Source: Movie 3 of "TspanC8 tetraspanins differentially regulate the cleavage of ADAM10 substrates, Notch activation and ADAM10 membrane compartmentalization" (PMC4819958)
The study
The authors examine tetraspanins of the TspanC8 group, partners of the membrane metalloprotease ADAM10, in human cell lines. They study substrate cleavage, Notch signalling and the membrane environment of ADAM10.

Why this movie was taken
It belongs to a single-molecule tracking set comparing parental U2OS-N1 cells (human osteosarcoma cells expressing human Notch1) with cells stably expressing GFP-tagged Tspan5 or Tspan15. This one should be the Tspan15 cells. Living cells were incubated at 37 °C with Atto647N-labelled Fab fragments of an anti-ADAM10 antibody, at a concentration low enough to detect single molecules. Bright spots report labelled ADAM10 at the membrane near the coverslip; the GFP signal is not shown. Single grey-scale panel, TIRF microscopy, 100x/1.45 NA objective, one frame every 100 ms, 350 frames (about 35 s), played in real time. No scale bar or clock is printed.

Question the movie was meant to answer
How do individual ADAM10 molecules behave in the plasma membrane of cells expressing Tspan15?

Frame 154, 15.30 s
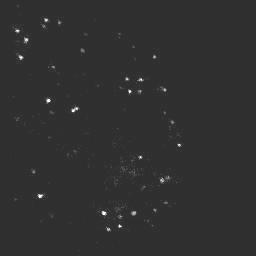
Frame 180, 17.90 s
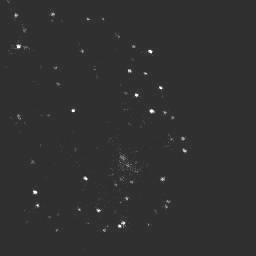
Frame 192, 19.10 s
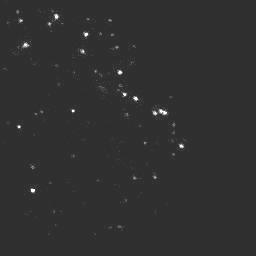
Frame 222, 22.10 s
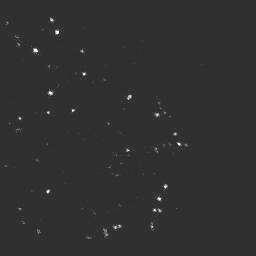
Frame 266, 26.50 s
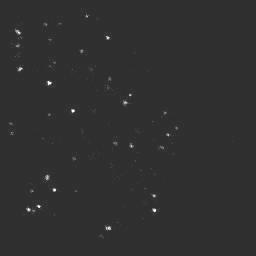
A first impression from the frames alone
A third very long-lived fixed ADAM10 site underlies the short-lived right-edge gatherings. The notes describe this edge as loose trios that form and break. In the close-up sheets a dim to moderate spot lies at practically the same place in nearly every sampled frame from 13.9 s to 34.9 s, before, during and after the 18.6 s gathering. It is particularly clear from 24.9 to 34.9 s, when it is mostly on its own. Inference: the gathering may form around a pre-existing retention point (partner assembly, cortical anchor or clathrin structure) rather than by chance crossing. Fab stuck to glass at the cell edge is a serious alternative. It would not explain the gathering, which could then be a coincidence.

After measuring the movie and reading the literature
One fixed spot, no sign of trapping
One labelled ADAM10 spot near the edge of one living cell stays in place for a whole 35-second film, but in that film passing labels visit it no more than they visit other edge positions, and the two visitors followed closely both moved away again.

What could not be tested comes first: without a control Fab, bare-glass control or clathrin and actin images, neither the identity of this spot nor any anchor can be established.

The spot itself is real. In this one cell it sits at x = 164.5, y = 112.3 and gives signal in 349 of 350 frames; the exception, frame 302, also dims another fixed spot. A stricter test that needs a separate peak finds it in 89%. It is there from the first frame, not only from 13.9 s. In its quiet period it wanders by about 20 nm. Two other sites are equally persistent, so 'third' is right.

The claim that it underlies the gatherings is not supported. I placed an artificial fixed spot with the same brightness trace at 75 other edge positions and counted neighbours in the same way. The real site ranks between the 45th and 80th percentile on the visit measures (up to the 82nd against 28 positions on the same edge): often above the median, never extreme. Simulated trapping was readily detected. Nearby labels did not take shorter steps, although only 55 steps were available.

I also fitted two visits frame by frame. In the 18.6 s gathering a bright label appears suddenly about 0.5 µm from the site, stays still for roughly nine frames, then moves left and joins another bright label. An earlier visitor came no closer than about 0.5 µm, lingered for about two seconds and left. Neither was captured: 0 of 2. The pauses are the best evidence for a retention effect, but they took place beside the site, and such visits fall within the control range. A weak trap cannot be excluded from one site.

Most likely this is one or a few confined ADAM10 molecules. The paper classes 16% of ADAM10 trajectories in Tspan15 cells as confined, alike at periphery and centre, and Fig. 9 shows no edge enrichment of ADAM10 with Tspan15. Related work reports CD9 confined throughout observation. Fab stuck to glass remains the main rival. No persistent spot was found outside the cells in three movies, against 28 inside, which argues against glass for the group; for this movie alone the evidence is weak (0.07).

Fixed sites occur in both other movies, with no gathering excess at the five tested. With one cell per condition no comparison of cell types is made. The nearest paper is the source itself; what is left as new is only a negative test at one site.

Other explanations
1. Fab stuck to glass, or fixed debris (about 15%). For: immobile to about 20 nm; Atto647N probes bind glass nonspecifically (PMC3458086). Against: 0 persistent spots off the cell in 3 movies (54,600 px, maximum occupancy 0.03) against 28 sites above 50% occupancy inside cells; probability under uniform binding about 6e-5 pooled, but 0.07 for this movie's 5 sites, so not excluded for this one site. The pooled test also assumes that bare and covered glass bind Fab alike and are equally lit.
2. A retention point that captures passing ADAM10 and seeds the gathering (about 5%). For: it predates the gathering, and 2 labels paused nearby. Against: injected-spot control (75 positions), unslowed steps, and 0 of 2 visitors captured.
3. Tspan15-GFP vesicle below the site: unlikely. The site maps, by eye, to a dim sheet without a bright punctum (separate snapshot), and Fig. S2 shows ADAM10 not enriched in the Tspan15 late endocytic compartment.
4. Drift or repeated frames: excluded (no duplicate frames; other spots move while this one does not).

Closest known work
Nearest: PMC4819958 (source, opened). Same: these data, with confined ADAM10 plotted as a class. Differs: no single site followed for the whole film and no arrival test. What is left as new is only that negative test at one site.
PMC4036545 (opened, passages): some CD9 is purely confined throughout observation, and diffusing CD9 is trapped for seconds in tetraspanin-enriched areas. Same: long confinement. Differs: protein; such trapping was not detected at this site.
PMC8395132 (opened, passages): CD9, CD81 and CD82 tracking at 100 ms; accuracy about 50 nm from an immobile Atto647N molecule. Differs: proteins.
PMC3458086 (opened, passages): Atto647N probes stick to glass and give false immobile molecules; 5-15% of EGFR is truly immobile. Same ambiguity; different receptor.
PMC6892437 (opened, passages): ADAM10 and TspanC8 endocytosis; no tracking found in the passages.
PMC4648588 (abstract only): immobile EGFR gathers in clathrin-coated pits; different receptor.

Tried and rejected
Shared flicker as an excitation artefact: high-frequency amplitude correlation with other fixed sites is weak (R-L 0.16, R-T 0.21), except an unexplained -0.61 with the lower site; only frame 302 is a clear global dip.
Uninjected edge controls (400 points; R at the 35th-57th percentile, 0 for two neighbours) were biased, because a real spot hides neighbours; replaced by injected spots.
Automatic linking through the gathering swapped identities between the visitor and the site; replaced by multi-spot fits.
Lifetime as evidence for an unusual site: rejected, since spots per frame fall only from 92 to 46 over the film, so one label lasting 35 s need not be strange (inference).

